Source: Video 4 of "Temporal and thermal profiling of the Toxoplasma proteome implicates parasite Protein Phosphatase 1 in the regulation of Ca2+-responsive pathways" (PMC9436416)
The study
The authors use proteomics to look for proteins of the parasite Toxoplasma gondii that respond to calcium, then study one of them, the protein phosphatase PP1, by removing it quickly and testing the parasites.

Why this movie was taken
To follow calcium in parasites with and without PP1 after A23187, a calcium ionophore (4 µM). A companion movie uses another stimulant, zaprinast. Parasites grow in groups inside vacuoles in human fibroblasts and carry the calcium sensor GCaMP6f (brighter when calcium rises), shown in false colour, apparently dark blue for dim to yellow for bright (no colour key given). Three labelled panels, left to right: TIR1 (parental strain), PP1-AID + vehicle (PP1 carries a degradation tag but is not degraded on purpose), PP1-AID + IAA (auxin added to degrade PP1). Host cells are not labelled. Printed clock 0 to 258 s, probably one image every 2 s. Scale bar 20 µm. In the last frame the middle panel and its label are blank; the paper does not say why, possibly a shorter recording.

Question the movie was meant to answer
How do parasite calcium signal and parasite behaviour change over time after A23187, and does this differ between the three conditions?

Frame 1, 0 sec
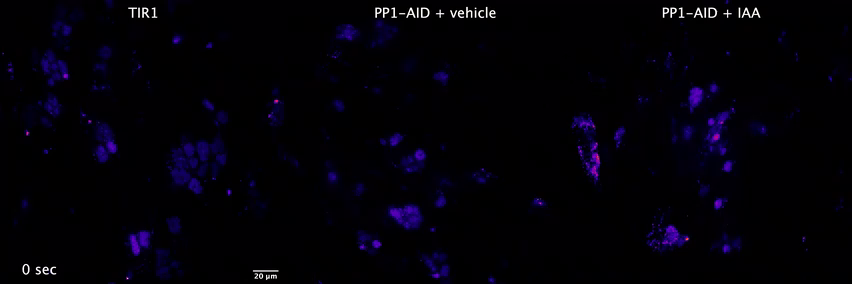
Toxoplasma tachyzoites sit here in clusters, the progeny of repeated division inside parasitophorous vacuoles within unlabelled fibroblasts. A resting parasite keeps cytosolic calcium low by pumping it into stores such as the ER and out of the cell. In other work, a calcium rise activates calcium-dependent kinases, which drive microneme secretion and actin-myosin gliding. Secreted perforin helps break the vacuole, and the parasites leave the host cell (egress).

A23187 carries calcium across membranes directly, largely bypassing the cGMP signalling that zaprinast stimulates. The test is therefore whether parasites lacking the phosphatase PP1 can still raise and sustain calcium, and then egress, when that upstream step is skipped. TIR1 controls for the strain and vehicle controls for the degradation tag itself.

At 0 s, parasites in all three conditions look close to rest: GCaMP6f is dim in most clusters, and the vacuole groups are compact, with no sign yet of parasites dispersing. A few parasites are modestly brighter, perhaps from differences in sensor level or resting calcium. The scattered bright specks, and the granular patches most obvious with IAA, do not look like whole parasites and are probably autofluorescent material or debris, so they are weak evidence that PP1 loss raises resting calcium.

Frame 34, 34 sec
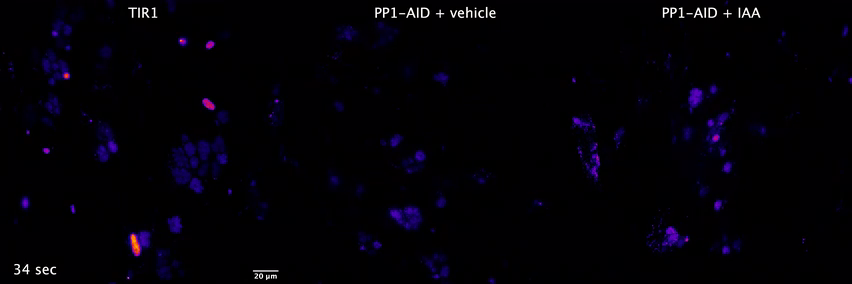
A23187 now appears to be reaching the TIR1 parasites, and cytosolic calcium is starting to climb, but only in some of them. GCaMP6f stays flat until about 22 s, then several widely separated bodies brighten together by 28 s and further by 34 s. That shared onset suggests ionophore arrival rather than independent spontaneous spikes.

The early responders are isolated parasites or small groups, including an elongated one whose immediate neighbour stays dim. The large rosettes hardly change, though one small rosette brightens faintly at 34 s. Some early responders may be extracellular, or in vacuoles that the ionophore reaches sooner; host membranes and host calcium buffering could delay the others. None has visibly moved, so calcium is rising before any egress.

With IAA, two small bodies at the far edge of the field begin to brighten faintly from about 30 s, only a few seconds after the first TIR1 responders, so some parasites given auxin can respond early. Vehicle-treated parasites are still silent. Their lag cannot come from deliberate PP1 loss; the tag itself, or different addition times if the panels were recorded separately, could explain it.

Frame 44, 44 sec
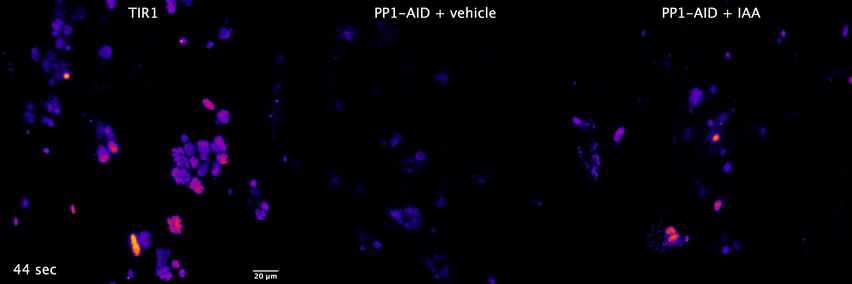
The calcium rise has now spread to the intravacuolar TIR1 parasites. GCaMP6f climbs steadily through whole rosettes, first in the small rosette that was already faintly brighter, then from about 38-40 s across the large cluster of rosettes, where those at one side and the lower edge lead. Parasites within a rosette brighten roughly together, which could reflect shared ionophore exposure or, as other work shows, cytoplasmic connections between siblings. This staggered, graded rise fits A23187 crossing host and vacuole membranes at different rates. The rosettes keep their shape, so calcium still precedes any visible egress.

With IAA, the response spreads to several more parasites, most clearly a bright pair inside a granular patch, so that patch was not just debris as I suggested. Parasites given auxin can therefore raise calcium. Vehicle parasites remain nearly flat, so response order does not track PP1 loss; differing ionophore arrival between recordings is a likely reason.

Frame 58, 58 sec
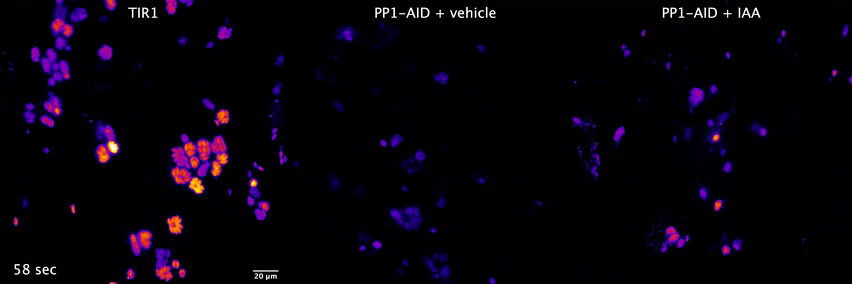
The TIR1 rosettes are still gaining calcium, while the first responders are already losing signal. GCaMP6f climbs through nearly every rosette, and one small group reaches the top of the display range by 56-58 s. Sustained ionophore-driven entry and store release probably outpace pumping there. The rosettes stay intact, so egress has still not begun in them.

Among the early responders, most fade gradually, including the elongated parasite, the one above the large cluster and a small bright body at the edge of the far chain of vacuoles. One isolated small body instead loses about half its signal between 52 and 56 s. Pumping could explain the fading, but sensor leakage or movement out of focus could too, particularly for the abrupt drop. A few slender bodies become visible beside the TIR1 rosettes, but their origin is unclear.

With IAA, the bright pair dims as several scattered parasites brighten, so parasites given auxin also respond asynchronously. Vehicle parasites now rise only slightly, in a few small groups, so a PP1-specific difference still cannot be drawn.

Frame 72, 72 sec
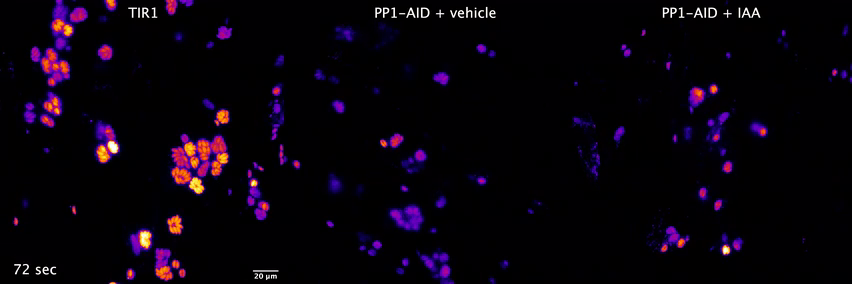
Vehicle-treated PP1-AID parasites now mount a clear calcium rise, so the tag does not abolish the response to A23187. GCaMP6f leads in a small isolated body that had already begun to brighten, then climbs from about 60 s in the small vacuole beside it. The neighbouring rosette speeds up from about 66 s, while the larger, dimmer group gains only slowly. This repeats the graded, vacuole-by-vacuole rise seen earlier in TIR1, which fits gradual ionophore loading. Because these parasites, with PP1 not deliberately degraded, lag even some given auxin, timing still cannot be credited to PP1 loss; addition time or a partial effect of the tag could explain it.

In TIR1, groups that lagged are catching up, and another rosette reaches the top of the display range by about 72 s, where further rises would be hidden. Most of the large cluster climbs more slowly, perhaps as pumping begins to balance entry.

With IAA, some parasites fade as others brighten, one strongly, so calcium remains asynchronous. Intact rosettes in TIR1 and vehicle show no clear egress.

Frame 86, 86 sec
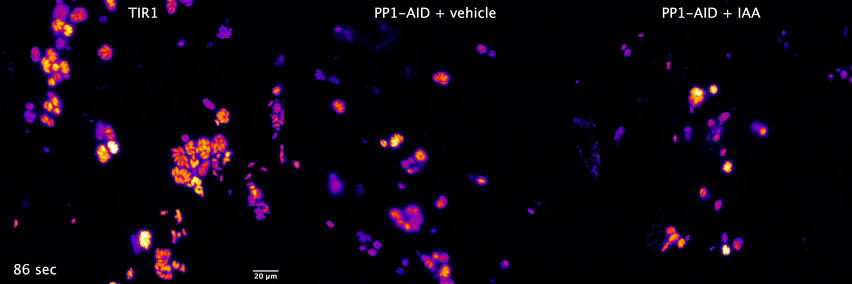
TIR1 parasites have begun to egress, about 40 s after calcium started climbing in the rosettes. Slender parasites separate from a small group beside the large cluster by about 76 s. The isolated rosette below the cluster opens at 80 s and has scattered into individual crescents by 86 s, while vacuoles at the cluster's edge loosen from about 80-84 s. Such quick, directed dispersal fits active gliding after vacuole rupture, and the departing parasites still carry raised GCaMP6f signal. The delay probably covers kinase activation, microneme secretion and motor engagement. Two of the brightest groups stay intact, so peak signal alone does not set the order of exit.

Early responders that had faded now raise calcium a second time: with IAA the pair in the granular patch jumps between 82 and 86 s, and in TIR1 the parasite above the large cluster jumps at 84-86 s. A rise this abrupt could be renewed store release, or calcium flooding in as the host cell's barrier fails; nothing here reports which.

Vehicle rosettes gain calcium broadly, and the large group brightens first along one side, but they hold together. With IAA another vacuole climbs steadily, without clear dispersal. Since vehicle parasites have not left either, and rose later than TIR1, missing egress cannot yet be blamed on PP1 loss.

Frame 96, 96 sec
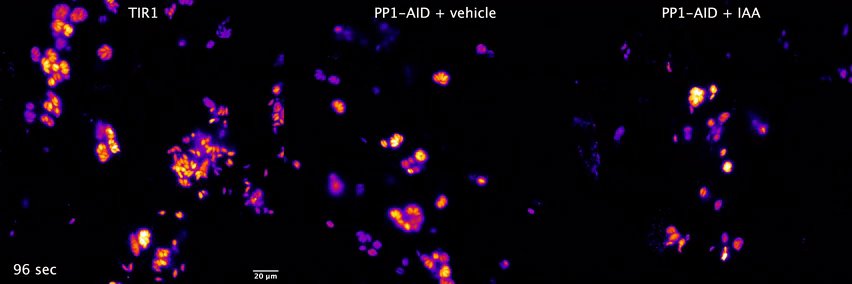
Egress now sweeps through the large TIR1 cluster, with vacuoles opening one after another. The upper rosettes loosen from about 90 s and lose their petal arrangement by 96 s, while those at the lower side break up from about 92 s. The small rosette above the cluster opens over the same period. Once one vacuole ruptures, its parasites and secreted perforin may weaken the shared host cell and help its neighbours leave, though similar ionophore timing could also explain the succession. The haze left behind is probably parasites gliding out of focus. One of the two brightest groups also starts to spread, while the other holds. Beside that one, the elongated early responder, which had faded, jumps back abruptly between 92 and 96 s, a second calcium rise perhaps caused by store release or loss of the host barrier.

Vehicle rosettes keep gaining calcium without dispersing. With IAA, the first parasites begin to leave: a slender one slides out of a small bright vacuole beside the brightest one at 94-96 s, and another emerges from the small vacuole next to the packed pair in the granular patch. A very bright parasite or pair lower down stretches and shifts from about 90 s. Parasites given auxin therefore begin exit while vehicle parasites are still held.

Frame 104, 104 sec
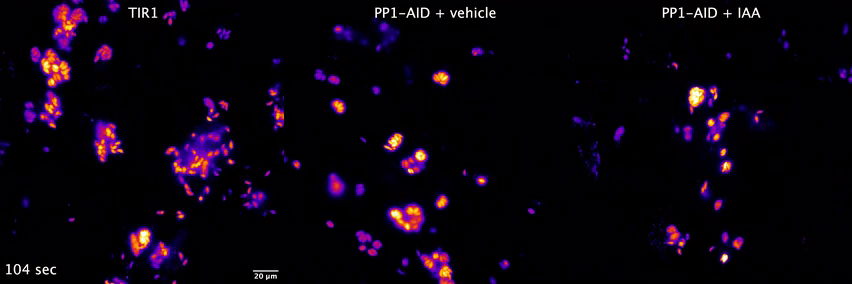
TIR1 egress now reaches the densest rosette of the large cluster, which breaks up within about 6 s. Its parasites are still packed at 98 s, then leave or shift to its rim from 100 s, while a small group below it draws out into a file heading away. Neighbours following the same path suggest gliding through a shared exit, not passive spilling. To the cluster's left, parasites fan out from one side of their group, while the far chain of rosettes still looks packed. The brightest group still holds. Departed parasites keep a raised but submaximal GCaMP6f signal.

Vehicle parasites give their first hint of activation: the small body that led the calcium rise stretches out from about 98 s and slides against the small vacuole beside it, whose own parasites start to resolve as slender bodies at 104 s. No clear dispersal follows yet.

With IAA, exit from small vacuoles proceeds. The small bright vacuole beside the brightest one separates into several slender parasites, and a hazy group resolves from 98-100 s into slender parasites moving away from its blurred remnant. A parasite lower down stretches away from its vacuole too. Some parasites given auxin can therefore activate motility and leave, though how completely PP1 was lost in each is unknown.

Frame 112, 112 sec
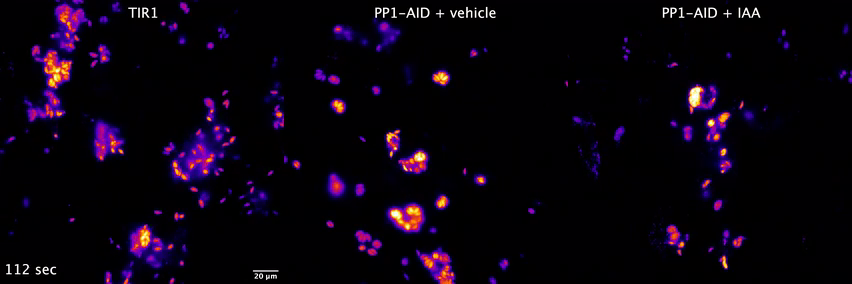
Vehicle-treated parasites now begin to egress, so the degradation tag does not block exit. The small vacuole among the first to respond loosens at 106 s, and its slender parasites spread out by 112 s, roughly 45 s after its GCaMP6f signal began climbing. That resembles the roughly 40 s delay in TIR1, so much of the vehicle lag probably lies in calcium loading, not in the steps from calcium to motility. The neighbouring rosette starts rearranging too, while the largest group holds.

In TIR1, parasites keep thinning out of the large cluster, and the file below it breaks into separately moving individuals. The brightest group finally begins to loosen: a parasite protrudes from its edge by 110-112 s as peak signal falls, perhaps through calcium clearance or parasites shifting focus.

With IAA, parasites from the hazy group now lie well apart from each other, and the very bright lower vacuole splits into at least two slender bodies. These small vacuoles opened about 40-50 s after their calcium began to rise, much like the other two conditions. The brightest vacuole is still packed, but by 112 s it loosens on one side into a dim arc that joins the parasites freed beside it.

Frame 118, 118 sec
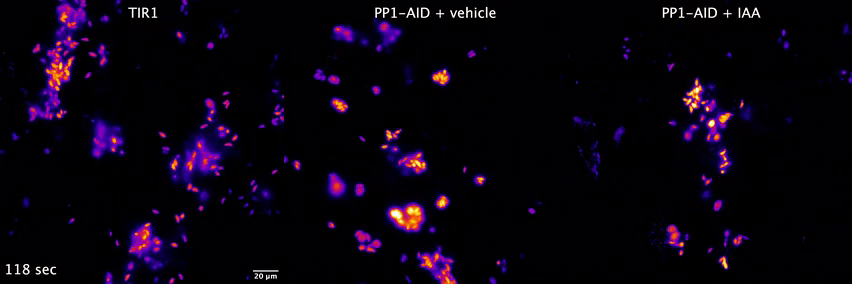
Egress with auxin now becomes a mass dispersal. The brightest IAA vacuole is still packed at 114 s, bursts into a radiating spray of slender parasites at 116 s, and spreads further by 118 s, while the dim arc beside it breaks up. Outward movement this fast suggests active gliding, with GCaMP6f still high in the leaving parasites. Just below, another group has separated into a short chain of slender parasites, and one at the lower right starts to slip out of its vacuole. At least in these vacuoles, then, ionophore-driven calcium can probably trigger motility and exit despite auxin, unless residual PP1 was enough. The packed pair in the granular patch does not move.

In vehicle, the second rosette follows its neighbour, separating into distinct slender bodies by 116-118 s, and the lowest group loosens. The largest group holds despite strong signal, again showing that high calcium alone does not set exit time.

In TIR1, the bright rosettes in the chain of vacuoles at the far side from the large cluster come apart into individual crescents, and their peak signal falls. Single parasites glide away nearby, while the fanned-out group dims, probably as parasites leave the focal plane.

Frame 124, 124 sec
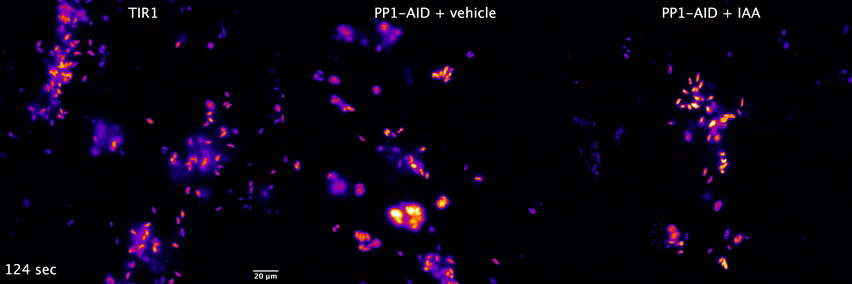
Vehicle-treated parasites now egress from several separate vacuoles, so exit there is becoming general despite the late start. A small group in the upper left of the panel opens into a short file by 122 s, the bright upper group spreads by 124 s, and the second rosette thins as parasites leave or shift focus. The largest group still holds, with near-maximal GCaMP6f signal.

With IAA, the sprayed parasites keep moving outward and spacing apart, still with high calcium, so their burst has become sustained dispersal, probably active gliding. A bright group at the base of the spray begins to stretch out as well, while the packed pair in the granular patch does not change. Exit is uneven with auxin, as it also is in vehicle.

In TIR1, parasites continue separating along the far chain. One that has left the large cluster travels about 15 µm in 6 s, roughly 2.5 µm/s, in a steady direction. That is fast, persistent movement, typical of actin-myosin gliding rather than drift, and its submaximal calcium is evidently enough to sustain it.

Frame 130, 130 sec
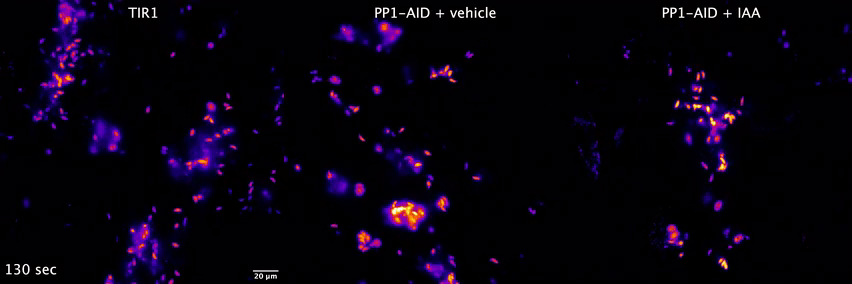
The largest vehicle group finally activates, with its parasites moving before they have clearly left. A slender parasite pushes up from one lobe at 126 s, and by 130 s bright parasites bridge the gap between the two lobes. The lobes are probably separate vacuoles in one host cell. Crossing between them while the overall outline stays nearly intact suggests that vacuole barriers may have broken while the host cell still holds the parasites in, though overlap in depth could look similar. This group's GCaMP6f signal had climbed almost in step with the second rosette, which opened some 15 s earlier, so late calcium loading explains little of its long hold.

The adjacent small vacuole loosens by 130 s, and the petal-like group below loses its order, so activation is spreading among the late vehicle vacuoles.

With IAA, the dispersed parasites keep shifting and reorienting with high calcium, and the two bright groups at the base of the spray come apart into slender bodies. The packed pair in the granular patch stays put. TIR1 parasites mostly continue dispersing.

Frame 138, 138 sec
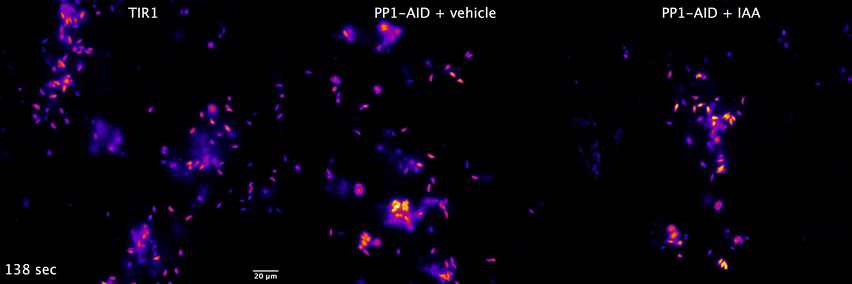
The largest vehicle group now begins to egress, from one lobe only. Between 132 and 138 s the lobe nearer the small neighbouring vacuole loses its bright, packed parasites, leaving a dimmer arc that reaches toward that neighbour. The arc is probably parasites streaming out partly above or below focus, though sensor leaking from damaged parasites could also contribute. The other lobe keeps its parasites clustered and near-maximal in GCaMP6f signal, so the bridging I saw at 130 s probably did not mean both vacuoles had opened; overlap in depth now seems likelier.

The small neighbour opens over the same period: a slender parasite slides out of its lower edge at 132 s and lies outside by 138 s. Exit from adjacent vacuoles so close in time fits shared host-cell breakdown or similar ionophore loading.

Vehicle parasites in the upper file separate into individuals that still carry high calcium. With IAA, the dispersed parasites keep repositioning and those at the base of the spray spread further, while the packed pair in the granular patch stays in place. TIR1 groups continue thinning.

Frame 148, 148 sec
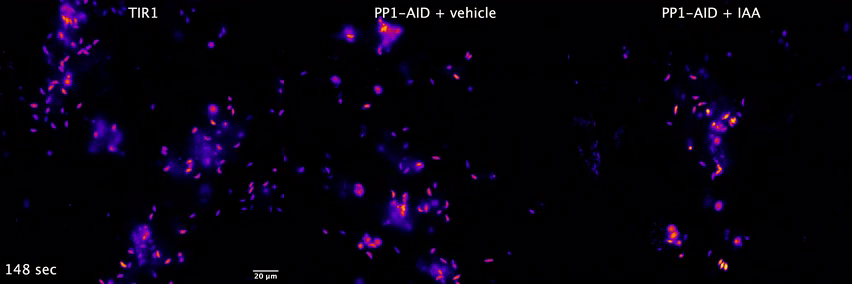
The last packed lobe of the largest vehicle group now activates. Its parasites stay clustered at 138-140 s, reshuffle from 142 s, then slide toward the lobe's upper edge, where one protrudes from a corner by 148 s. Peak GCaMP6f signal falls as they rearrange, perhaps through pumping or movement out of focus. They leave an even, sharply cornered haze larger than the parasite cluster. This probably outlines host cytoplasm containing sensor leaked from damaged parasites or the residual body after the vacuole opened, though defocused parasites could contribute.

The arc beside it detaches by about 144 s and gathers into a compact clump of bright bodies with slender parasites around it, which fits parasites still leaving together. The petal-like group below separates into individuals.

With IAA, the sprayed parasites reposition and keep high calcium. The packed pair in the granular patch does not move at all, although the few parasites already out beside it shift. TIR1 parasites keep spreading from the far chain.

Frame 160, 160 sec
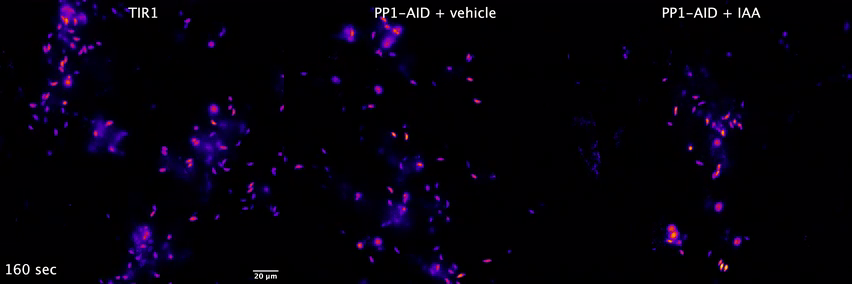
Vehicle-treated parasites are finishing egress around the largest group. The compact clump beside it breaks into separate slender parasites from 150 to 160 s and leaves little behind, so it was mostly parasites. The last lobe's haze shrinks and fades, which fits leaked sensor diluting or defocused parasites leaving. A nearby rosette that had held together collapses after 154 s to a small remnant, its parasites probably exiting out of focus.

Above them, one already isolated parasite brightens in place from about 156 s, a likely fresh calcium rise. Its new neighbour grows from a spot into a slender body, so tilting into focus explains part of its brightening.

Many freed TIR1 and vehicle parasites now barely move despite raised GCaMP6f signal, so elevated calcium does not guarantee continuous gliding; glides are probably intermittent.

With IAA, the sprayed parasites dim modestly, perhaps through calcium clearance, while the packed pair in the granular patch stays bright and motionless.

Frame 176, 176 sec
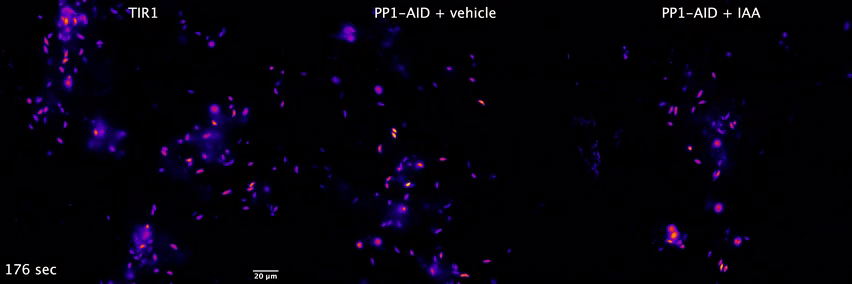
Freed vehicle parasites can resume gliding after a pause, so their stillness at 160 s did not mean motility had ended. In the bright pair above the former largest group, one parasite stays put while the other bends into an arc from about 168-170 s, sweeps roughly 10 µm around and lies beside it by 176 s. The curved path fits circular gliding, seen in other work when crescent-shaped parasites move on a surface. Both keep near-maximal GCaMP6f signal. Below them, several slender parasites appear around the last lobe's haze, probably moving into focus, while one upper vehicle group empties to a faint residue.

With IAA, many sprayed parasites dim further, probably through calcium clearance, although focus loss contributes. The lower-left group remains bright and packed, which argues against panel-wide bleaching and shows that sustained calcium has still not produced complete exit there.

TIR1 parasites keep thinning from their old vacuole sites.

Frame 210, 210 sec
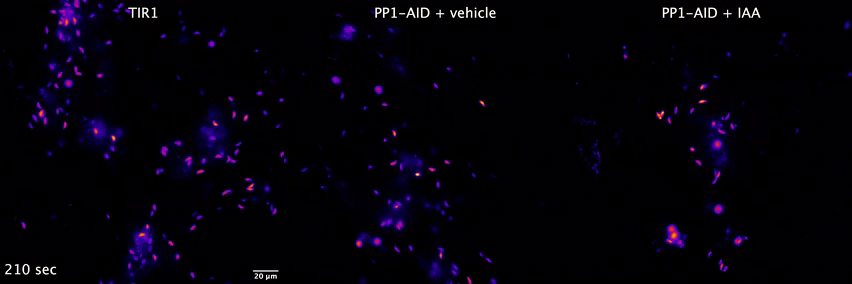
Freed parasites given auxin can raise cytosolic calcium again after it has partly cleared. At the outer edge of the IAA spray, two or three dim neighbours brighten from about 192 s to near-maximal GCaMP6f signal by 198 s without travelling far, and a pair above them also brightens. Renewed store release or ionophore-driven entry is likely, though parasites tilting or overlapping could add signal. Others stay dim, so calcium is handled parasite by parasite. The packed pair in the granular patch remains bright and still, but a few compact, unopened bodies persist in TIR1 and vehicle too.

In vehicle, the pair separates by 182 s as one member leaves. Beside the remnant of the second rosette, a near-maximal parasite bends and swings round almost in place, then shortens to a spot at 210 s. It probably pivots upright, resembling the twirling described elsewhere. The last bright bodies in that remnant disappear by about 206 s.

Most freed TIR1 parasites barely move, while a few travel beside the lowest group, supporting intermittent gliding. Left of the large cluster, one brightens almost in place by 204 s, so renewed rises are not specific to auxin.

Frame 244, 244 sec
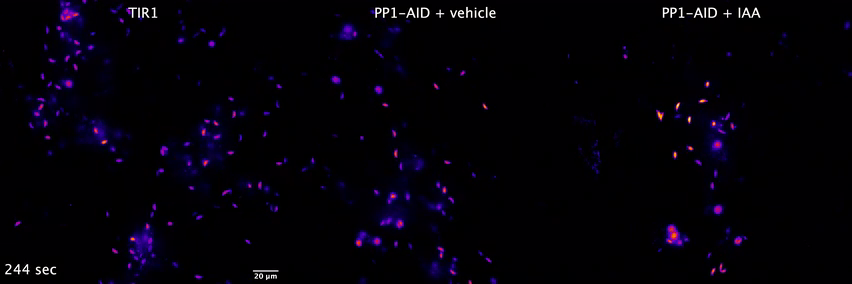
Freed parasites given auxin now show a second calcium rise across much of the former spray, extending the isolated re-brightening seen at 210 s. The outermost parasites stay near-maximal, the upper pair holds or increases its raised signal, and two dimmer neighbours between them climb from about 222-226 s and are close to maximal by 236-240 s. Because these parasites have separated, shared exposure or similar store refilling could coordinate them better than cytoplasmic connections. They stay slender and move little, so focus alone is unlikely to explain the rise. A lower one is different: it brightens at 236-240 s as it travels in from a blur, so focus explains much of its gain. Nearer the spray's origin one parasite also brightens but most stay dimmer, and the packed pair in the granular patch is unchanged.

The share of bright bodies with auxin grows from about one in ten at 176 s to about one in three, whereas TIR1 and vehicle show no such return. PP1 loss might alter calcium clearance or re-entry, but one field is weak evidence.

In TIR1, parasites near the emptied large cluster reposition or come into focus, while others scarcely move, and a bright one in the lowest group shifts until about 220 s and then stops. Gliding remains intermittent.

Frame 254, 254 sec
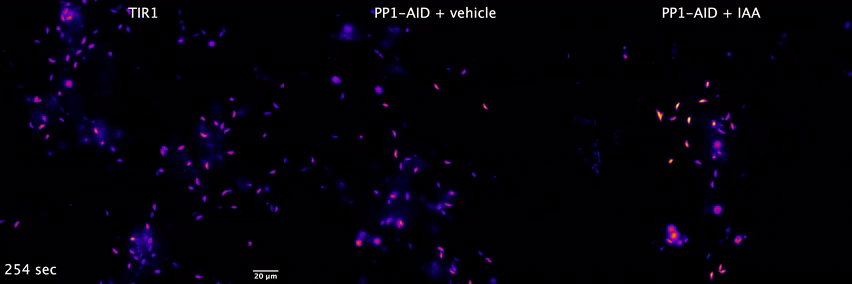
TIR1 parasites around the emptied large cluster restart gliding after pauses, more than two minutes after their vacuoles opened. One that had lain still sets off at about 250 s, while a dimmer neighbour approaches from the opposite side, covering roughly 10 µm in 6 s. By 254 s they lie almost touching beside parasites that hardly moved. Others pivot nearly in place or curve over a few micrometres. Each therefore seems to switch its motor on and off independently, and GCaMP6f signal does not pick out the movers. Two more sharpen from faint blurs below the cluster, probably settling or gliding into focus, so not every new bright body is a fresh calcium rise.

With IAA, most outer parasites stay near-maximal, so their second rise is sustained. One lower responder shifts, shortens to a dimmer spot at 248-252 s and lengthens again, which fits tilting better than calcium clearance alone. The lower-left group remains packed.

In vehicle, slender parasites appear beside the last lobe's haze, while most others stay put.

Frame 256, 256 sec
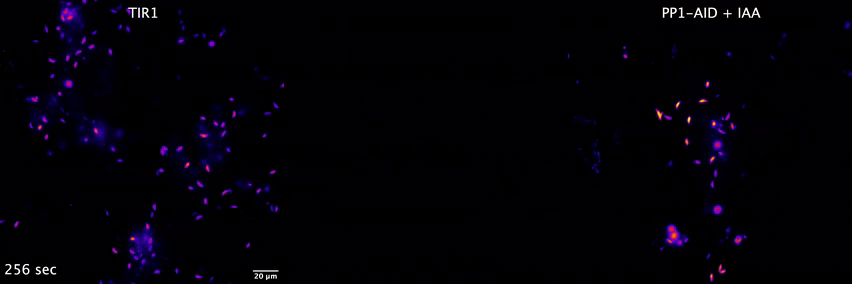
The freed parasites show no new collective response in these 2 s. The vehicle signal vanishes from every parasite at once, label included, so the recording has ended or is missing; calcium has not collapsed. Vehicle parasites were last seen mostly dispersed, many with raised GCaMP6f signal and a few still in compact groups. If that recording was simply shorter, the panels were probably filmed separately, which further weakens comparisons of onset time between them.

TIR1 parasites largely hold position around their emptied vacuoles with raised calcium, fitting pauses between glides.

With IAA, most outer parasites keep their second, near-maximal calcium rise, and the lower-left group stays bright and packed. One lower responder drops back to a faint spot, probably by tilting again, since its neighbours do not dim with it. A23187 can thus drive calcium and some egress despite auxin, but this one field leaves open whether PP1 loss causes the renewed rise or incomplete exit.

